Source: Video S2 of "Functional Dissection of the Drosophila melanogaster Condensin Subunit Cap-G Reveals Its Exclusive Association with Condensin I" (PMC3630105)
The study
The authors examine subunits of condensin, a protein complex involved in shaping and segregating mitotic chromosomes, in Drosophila melanogaster. They compare where fluorescently tagged subunits are during the cell cycle and test which subunits form complexes with each other.

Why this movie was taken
It is part of a basic comparison of several tagged subunits in living embryos. The embryo is at the syncytial blastoderm stage (nuclei share one cytoplasm) and is filmed through mitosis 12. It co-expresses SMC2h-EGFP (SMC2 with EGFP inserted internally, in its hinge region, under its own genomic regulatory sequences) and His2Av-mRFP1, a tagged histone variant that marks chromatin. Left panel: EGFP alone, in grey. Right panel: merge, SMC2-EGFP green and His2Av-mRFP red. Single-plane confocal images, 63x oil objective; the methods give one image every 18 or 20 s, and the frame count and clock fit 18 s. Printed clock in min:sec, 00:00 to 13:30. No scale bar in the frames.

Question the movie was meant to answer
Where is SMC2-EGFP relative to chromatin as the nuclei go through a division cycle, and does this change, and when?

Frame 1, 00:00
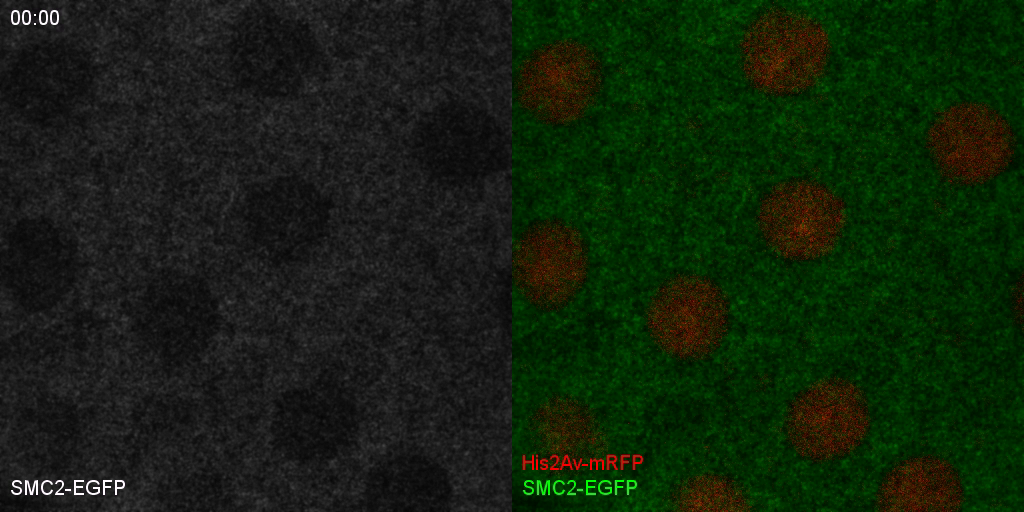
Syncytial nuclei lie just beneath the embryo surface in one shared cytoplasm, and they divide almost synchronously, every ten minutes or so at this stage, running on maternally supplied protein with very short interphases and no gap phases. Each cycle they must replicate their DNA, compact it into chromosomes that can be pulled apart without tangling, and then decondense it again. Condensin does much of that shaping: SMC2 and SMC4 pair at their hinges, and non-SMC subunits bridge their ATPase heads to form a ring that can hold and loop DNA. SMC2 is the core subunit shared by condensin I and II, so its EGFP tag reports where that core is, not which complex it belongs to or whether every subunit is present. In a companion embryo, Cap-G-EGFP, a non-SMC subunit, is concentrated inside interphase nuclei, so the subunits need not travel together. In these notes, condensin in interphase means this SMC2 pool.

Right now the nuclei are in interphase before mitosis 12. His2Av-mRFP fills round nuclei in a fine, diffuse texture, without resolved chromosomes. SMC2-EGFP is spread through the cytoplasm and is about a third weaker inside every nucleus, so most SMC2 is kept away from the DNA, probably by an intact nuclear envelope that it does not readily cross. The faint nuclear signal could be a small nuclear pool or just background; this frame cannot separate them.

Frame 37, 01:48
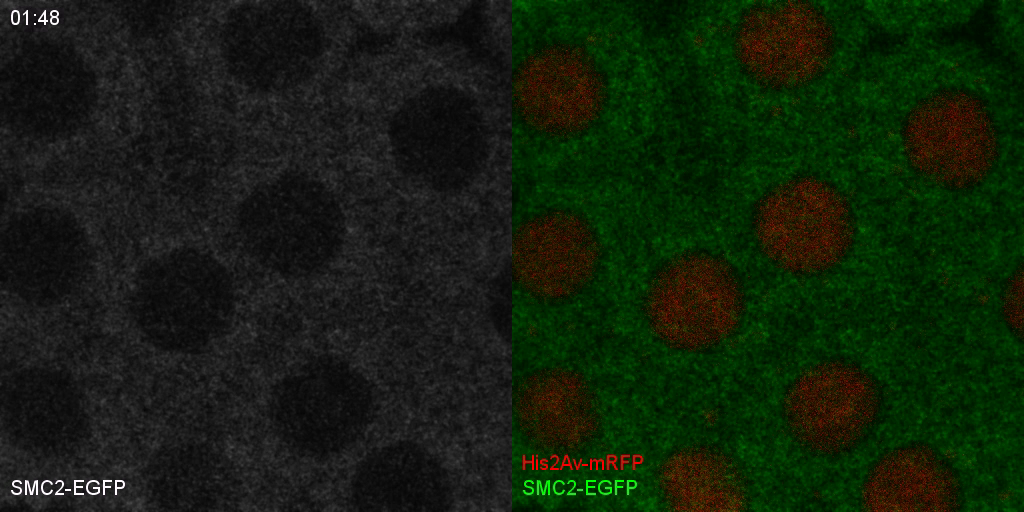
The nuclei are still in interphase and are growing, with condensin still shut out. Their profiles widen by roughly a tenth, mostly in the first minute, as expected if importins keep bringing in histones and replication factors through the pores while the DNA is copied. Because this is a single plane, some of that growth could be a shift in focus toward the nuclear equators.

SMC2-EGFP now outlines each nucleus as a darker, sharper-edged hole, so the envelope is evidently holding as a barrier even while the nucleus expands. The deeper exclusion suggests that part of the faint nuclear signal at the start was real SMC2, since diluted or lost, or simply out-of-focus cytoplasm; these frames cannot decide.

His2Av-mRFP has become more even, losing its slightly brighter patches, and shows no threads. Chromatin therefore remains decondensed, and SMC2 has not begun to gather on it anywhere in the field.

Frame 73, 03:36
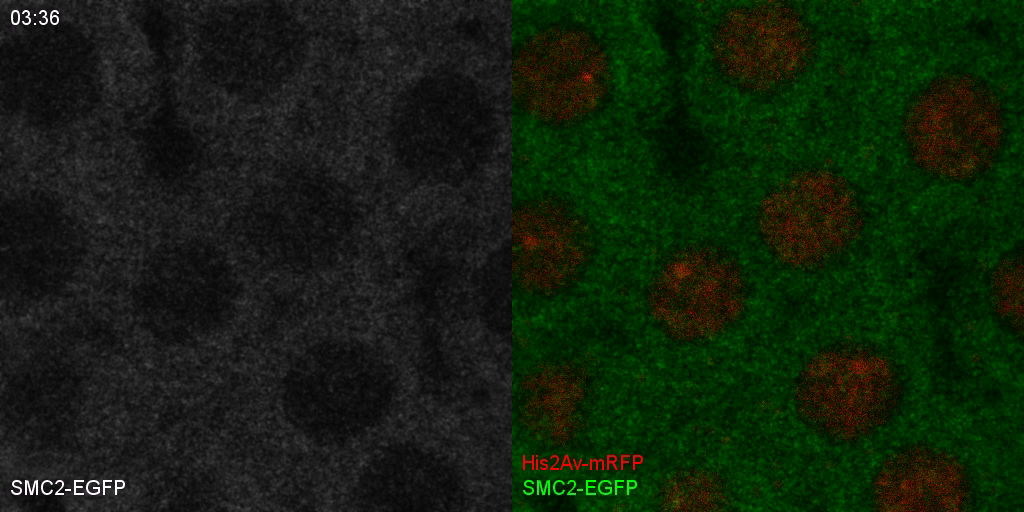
The chromatin is starting to reorganise, and SMC2 is beginning to enter the nuclei while most of it is still outside. From about 02:24, His2Av-mRFP loses its even texture and becomes patchy. By 03:00 to 03:36, several nuclei carry one or two brighter foci that persist from one time point to the next, so they are more than noise. These are probably pericentromeric heterochromatin, whose satellite repeats cluster and are known to compact in these late syncytial cycles. Late replication or the first steps of condensation could both contribute. No separate chromosomes are visible yet, so this is late interphase or, at most, the approach to prophase.

Over the same interval the SMC2-EGFP exclusion becomes slowly shallower across the field, from about 52 to 60 percent of the surrounding cytoplasm on average. The cytoplasm does not dim and the nuclei do not shrink, so a general focus shift is an unlikely cause; a slow rise in import, or a less tight envelope, would fit. The His2Av foci carry no clear SMC2 counterpart, so this early compaction proceeds without strong condensin enrichment. A nucleus cut by the lower edge does show one small SMC2 spot from 03:18, perhaps an early loading site.

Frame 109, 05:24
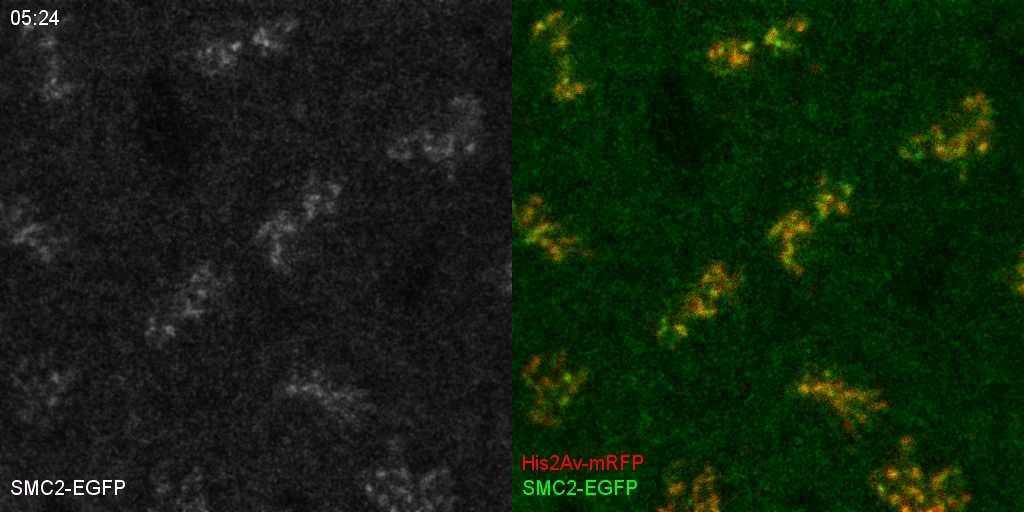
Condensin has reached the chromosomes as the nuclei pass from prophase into prometaphase. SMC2-EGFP foci stand above the noise in four of eleven nuclei by 03:54, in about six by 04:12 and in all by 04:48, when His2Av-mRFP resolves into short threads. In the upper left nucleus an early focus sits on the bright His2Av focus seen before, whereas at the left edge it lies beside one. The nuclei are still darker than the cytoplasm, at about 65 percent of it rising to 84 percent, so loading begins before the barrier is fully lost, perhaps through regulated import or early leakage. The foci may be centromeric, but no centromere marker tests this.

Between 04:48 and 05:06 the dark nuclear outlines largely vanish and SMC2 coats most chromatin, consistent with permeabilisation of the envelope, which in these embryos opens mainly near the spindle poles (PMC4659922). By 05:24 the chromosomes have drawn into ragged bands, probably as spindle microtubules congress them; lower nuclei appear less aligned. The cytoplasmic signal falls by nearly a fifth as chromatin brightens, fitting recruitment and mixing into the former nuclear space, though bleaching or focus may contribute.

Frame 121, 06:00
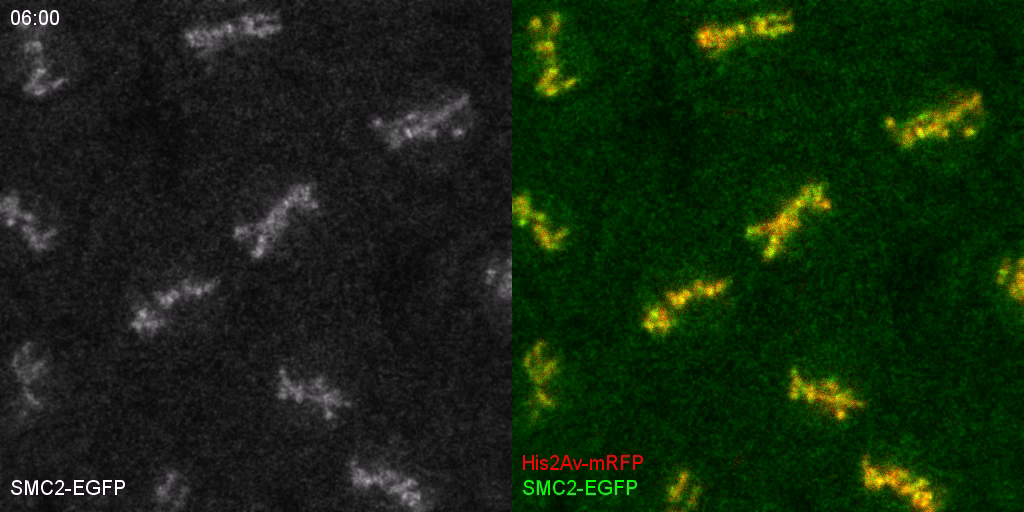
The spindles are gathering the chromosomes into metaphase plates, and condensin completes its main loading onto them early in this interval. The open clusters of 05:24 are mostly narrower bands by 05:42, including the looser ones among the lower nuclei, so these nuclei lagged only slightly. At 06:00 each nucleus still has one chromatin mass and no separated sister sets, which places them in late prometaphase or metaphase. Short projections from the plates are probably chromosome arms trailing from kinetochores held near the equator.

SMC2-EGFP follows His2Av-mRFP along plates and arms, with uneven brighter spots. SMC2 rises relative to His2Av by roughly 25 to 45 percent between 05:24 and 05:42, which supports real extra loading. By 06:00 both markers brighten together and their ratio no longer changes, so tighter packing or focus explains that later gain. Condensin there probably helps topoisomerase II disentangle sisters and gives chromatin the stiffness to resist spindle pull. A faint SMC2 haze appears around several plates. The His2Av beside them is several times too weak to match it, so soluble protein in the spindle region is likelier than out-of-focus chromatin.

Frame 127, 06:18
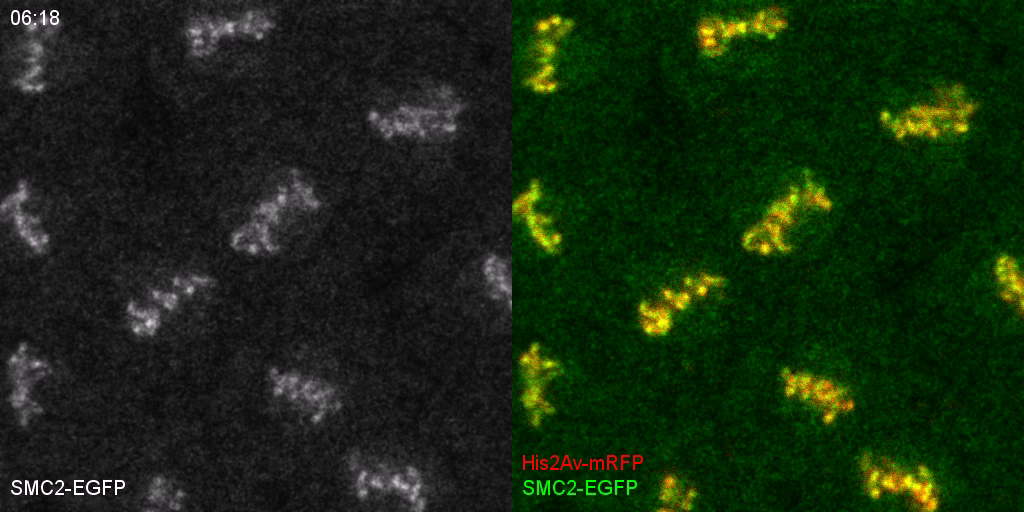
The chromosomes are held at the spindle equators, still under tension and still being adjusted, with condensin bound along them. No nucleus shows two separated chromatid sets, so the sisters are probably still joined by cohesin, with the spindle checkpoint holding back anaphase until every kinetochore is attached. The lagging nucleus at the lower left edge has drawn its split, faint chromatin into one more continuous band, which suggests congression is finishing there, although better focus could contribute. Elsewhere arms rearrange within 18 s: the central plate opens a loop at one end and the upper right plate broadens. This probably reflects mobile arms and plate tilt in a single optical section rather than early separation.

SMC2-EGFP stays on plates and projecting arms, in a more beaded pattern that His2Av-mRFP largely shares, so the beads may be chromosome segments seen end-on rather than condensin-rich sites. The haze beside several plates persists, which makes a soluble SMC2 pool in the spindle region somewhat more plausible, but out-of-focus chromatin remains possible.

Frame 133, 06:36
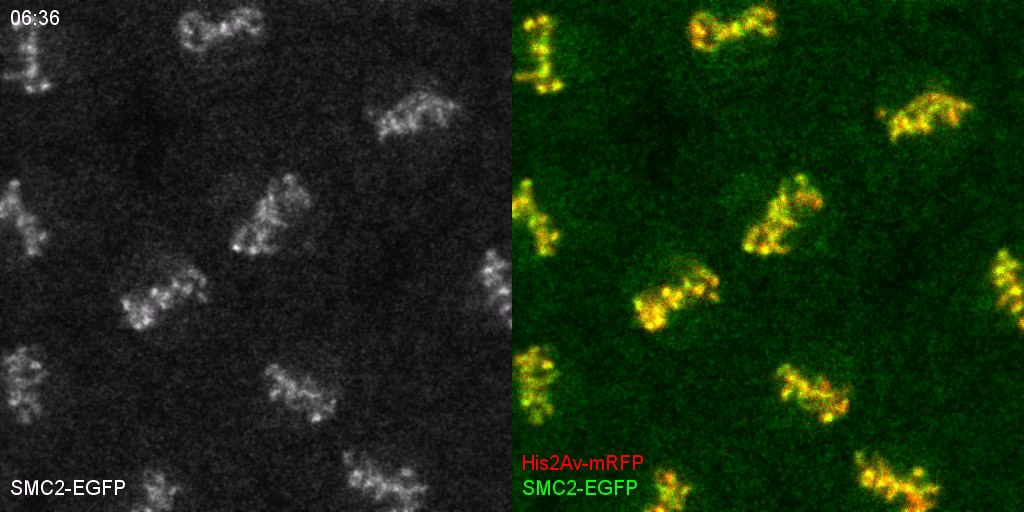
The spindles still hold the chromosomes in metaphase, with condensin bound along them and no paired sets moving apart. The plates keep changing shape over 18 s without a common direction. The upper right plate, broad at 06:18, is narrower and more curved, while a plate at the upper left edge now extends an arm sideways. This fits mobile arms and plates rocking through the optical section while kinetochores stay near the equator, probably under balanced microtubule pull.

The lower left edge nucleus has become wider and gappy again, so its continuous band at 06:18 was weak evidence that congression was finishing. Its gaps could be the first sister separation, but tilt is likelier because its neighbours show no matching split.

SMC2-EGFP follows His2Av-mRFP through these changes, and both brighten slightly together, so there is no clear gain or loss relative to chromatin. Faint His2Av accompanies the SMC2 haze beside the plate left of centre, but it reaches only about 3 percent of plate brightness, against about 20 percent for SMC2. Out-of-focus chromatin can therefore supply only a small part of this haze, and most is probably unbound SMC2 around the spindle.

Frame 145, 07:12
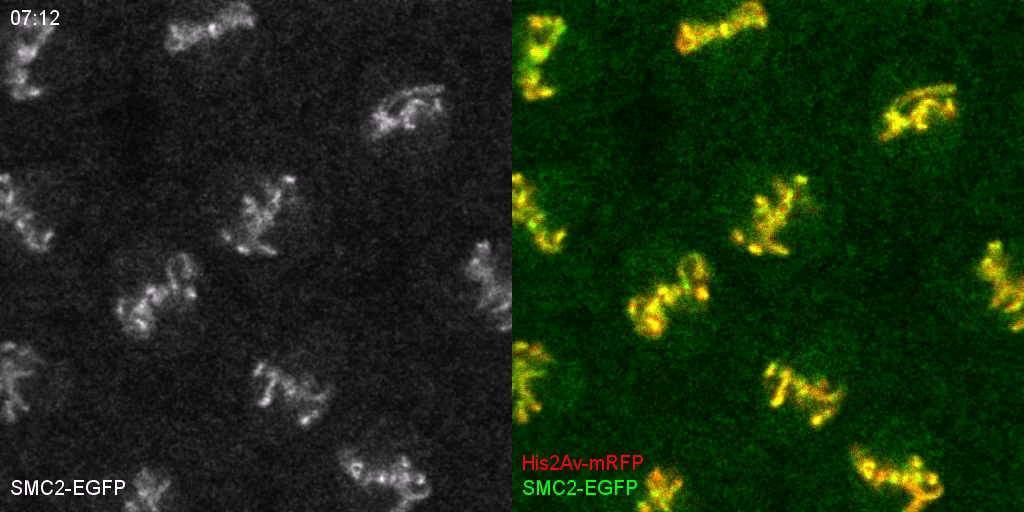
The spindles still hold the chromosomes in metaphase, and no nucleus has two sister sets moving apart. The chromosome arms are now easier to follow, as short rods and loops projecting from the plates. In the plate below centre, a rod resolved by 06:54 remains distinct at 07:12, so these arms keep their form over 18 s. Continued condensin-driven compaction could sharpen them, but so could arms rotating into the optical section. The upper right plate has opened a curved strand alongside its main mass. It stays joined at one end and no neighbour matches it, so a bent arm is likelier than anaphase.

SMC2-EGFP runs almost continuously along the rods, as His2Av-mRFP does, supporting the view that many earlier beads were arms seen end-on. Faint SMC2 also fills a rounded zone on both sides of several plates, with little matching His2Av. Out-of-focus chromatin now explains this haze less well; a soluble pool in the spindle region, perhaps retained by the remnant envelope, fits better.

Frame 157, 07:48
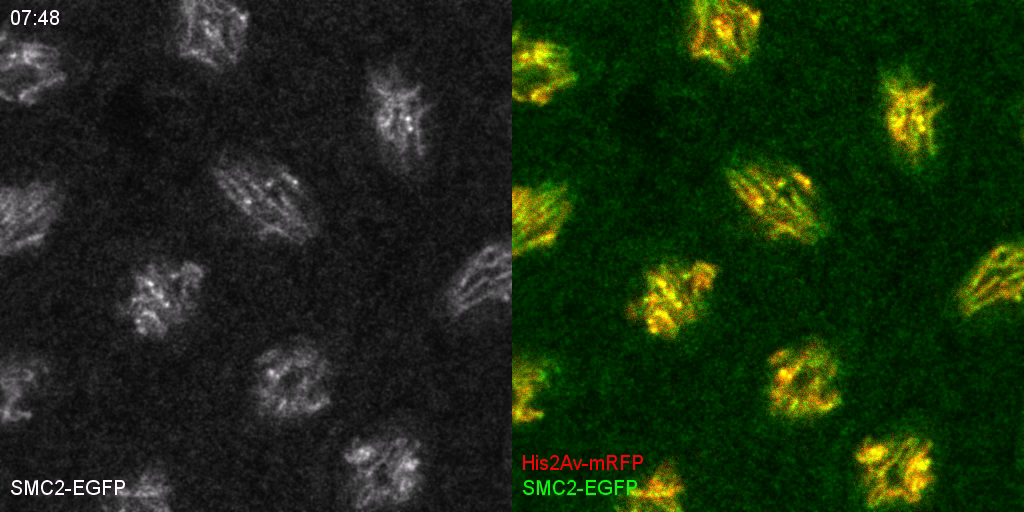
The spindles have entered anaphase, and condensin stays on the chromatids as they are pulled apart. The central, upper right and right-edge plates broaden by 07:30. By 07:48 their chromatin is drawn into near-parallel strands roughly perpendicular to the former plates, as expected when kinetochores lead toward opposite poles and the arms trail. The top nucleus goes from compact plate to spread strands within 18 s. Such a switch fits APC/C activating separase, which cuts the cohesin joining sisters. Several lower nuclei are less extended, one just opening a central gap, so they again lag by perhaps one time point, though spindle tilt could exaggerate this.

SMC2-EGFP lines the trailing strands along with His2Av-mRFP, so there is no bulk release at anaphase onset. Its dimmer appearance probably reflects the chromatin spreading out. Condensin there probably helps arms disentangle and recoil; other work in flies finds chromatin bridges without it. SMC2-rich fringes could be soluble protein, or chromatids moving between channel exposures.

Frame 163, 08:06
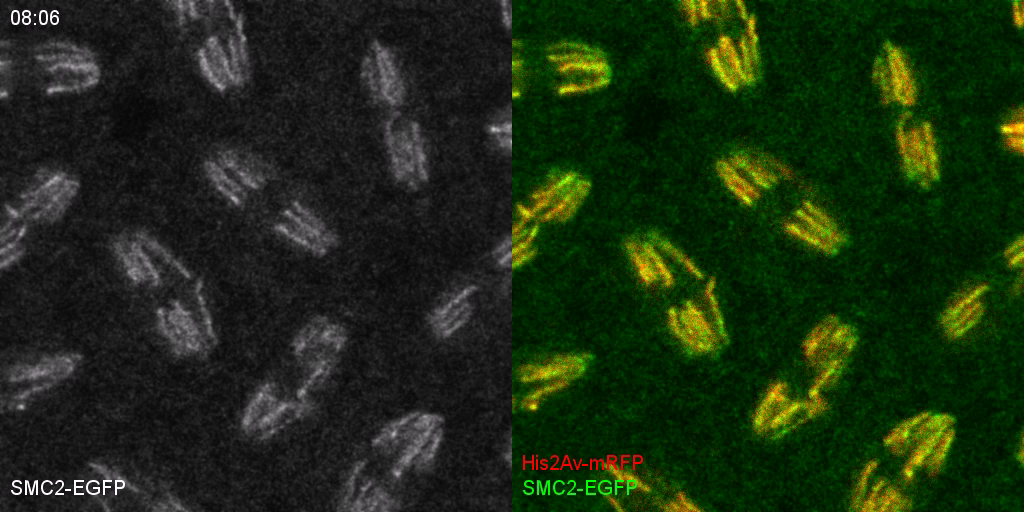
The spindles have pulled the sister chromatids into separate sets in almost every nucleus, with condensin still bound along them. Even the nucleus left of centre, a compact plate at 07:48, has divided within 18 s, so anaphase is fast once cohesion is lost. Arms trail in parallel toward the midzone, as expected when kinetochore microtubules shorten and lead at the centromeres. The central pair has a clear gap, while the pair below it is still joined by a strand, consistent with a lag of less than one time point.

SMC2-EGFP covers the arms nearly to their tips along with His2Av-mRFP, including the longest ones. Left of centre, two such arms nearly meet between the sets, probably sisters of a long chromosome separating last, where condensin's help in resolving and recoiling DNA matters most. The joining strand below centre could be a similar late pair or overlapping arms. SMC2-rich poleward edges might mark centromeric enrichment, but chromatid movement between channel exposures could produce the same offset.

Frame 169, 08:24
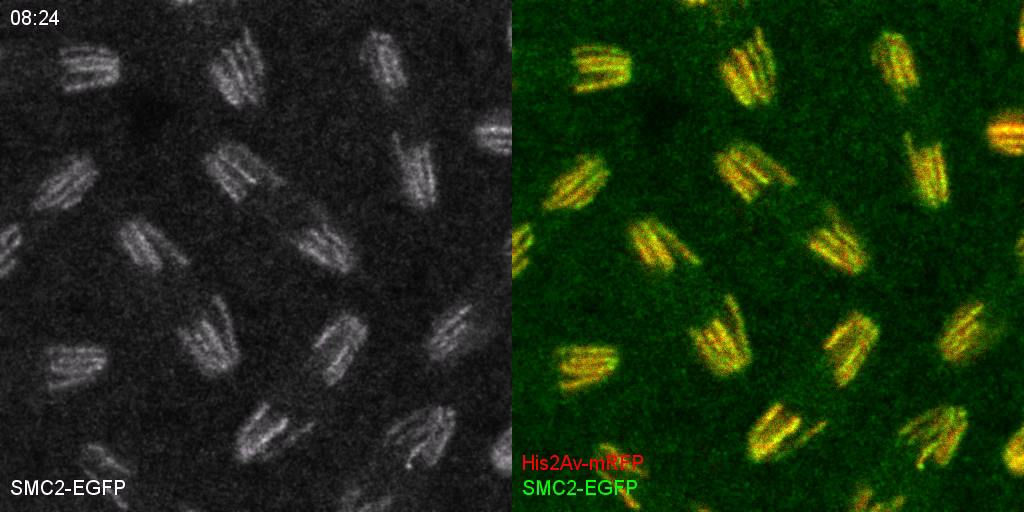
The spindles have carried every resolved sister set well apart, and condensin remains on the chromatids through this fast stretch of anaphase. The distance between sisters grows by roughly 40 to 60 percent in 18 s in the central, left-of-centre and upper right pairs. Kinetochore fibre shortening and spindle elongation could both contribute, but the poles are not marked.

The pair below centre has also parted, so its joining strand at 08:06 was a late-separating or overlapping pair of arms rather than a lasting bridge. Left of centre, the two long arms that nearly met now trail separately behind their own sets. No chromatin bridge is visible in this plane, consistent with completed disentangling, which condensin and topoisomerase II probably support.

SMC2-EGFP still follows His2Av-mRFP to the arm tips, with no clear loss. The poleward SMC2 fringes are less evident although the sets have moved far, so they remain weak evidence for centromeric enrichment.

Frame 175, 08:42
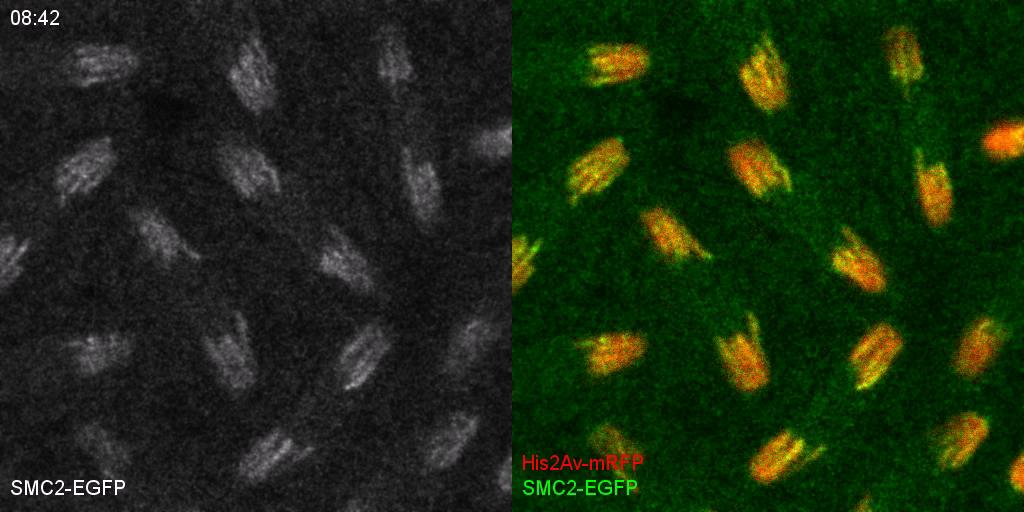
Condensin is starting to leave the chromatids in late anaphase, first at the leading, centromeric side. Within 18 s SMC2-EGFP dims and its strands blur, and it falls by about a third relative to His2Av-mRFP, which stays strong, so focus or bleaching alone would not explain the changed balance. In every set followed closely the poleward chromatin keeps about half as much SMC2 per His2Av as the trailing arms. The surrounding cytoplasm brightens by several percent at the same time, as expected if released SMC2 returns to it. This is the first convincing loss since loading.

Falling Cdk1 activity and phosphatase action probably trigger release. The arms may keep condensin longer because Aurora B and residual cyclin B-Cdk1 near the midzone sustain phosphorylation there, a gradient described in fly and human cultured cells (PMC6706241), though this movie does not test it.

Separation continues but slows, with sister distances growing by about a fifth. The chromatids pack into more compact masses, with arms drawn in, even as SMC2 falls, so bulk condensin loss does not immediately decondense them.

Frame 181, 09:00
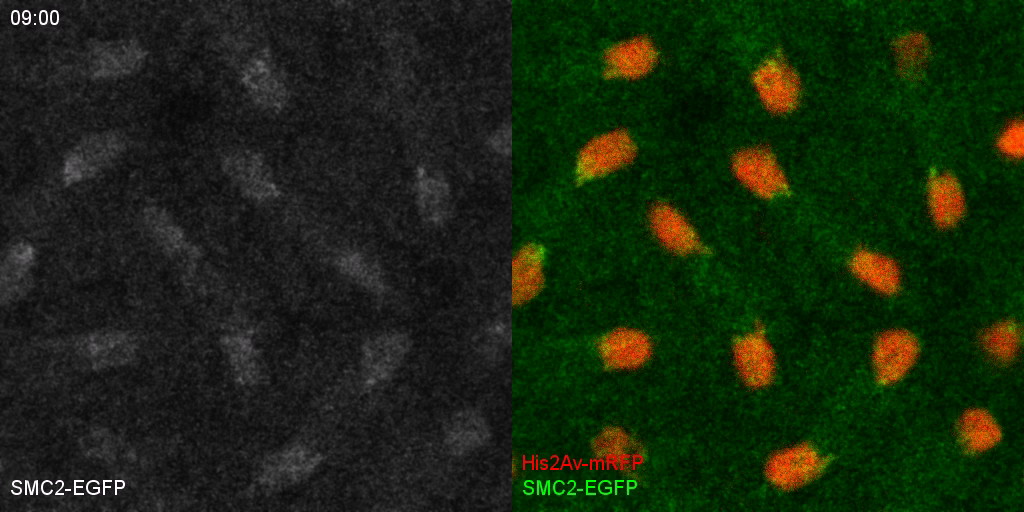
The nuclei are entering telophase, and condensin is leaving the chromatin fast. Within 18 s SMC2-EGFP falls from distinct strands to a weak haze over most sets, and more than half of what was left per His2Av at 08:42 is gone. His2Av-mRFP stays strong and the surrounding cytoplasm brightens again, which confirms real release back into the shared pool. The remaining SMC2 is clearest at midzone-facing arm tips, for example in the upper left and right sets, so release does run from the centromeric side toward the arm ends. A midzone Aurora B gradient fits this, but so would later release from arms that finish separating last.

The chromatids shorten along the spindle axis and merge into smooth ovals without resolved strands. They therefore draw together as condensin leaves, probably through chromatin adhesion and other telophase factors. Sister distances grow only about 4 to 8 percent, so poleward movement is nearly finished. Faint SMC2 lingers between several sister sets, perhaps released protein in the midzone. The chromatin is still nearly twice as bright as the cytoplasm in SMC2, so renewed nuclear exclusion has not begun.

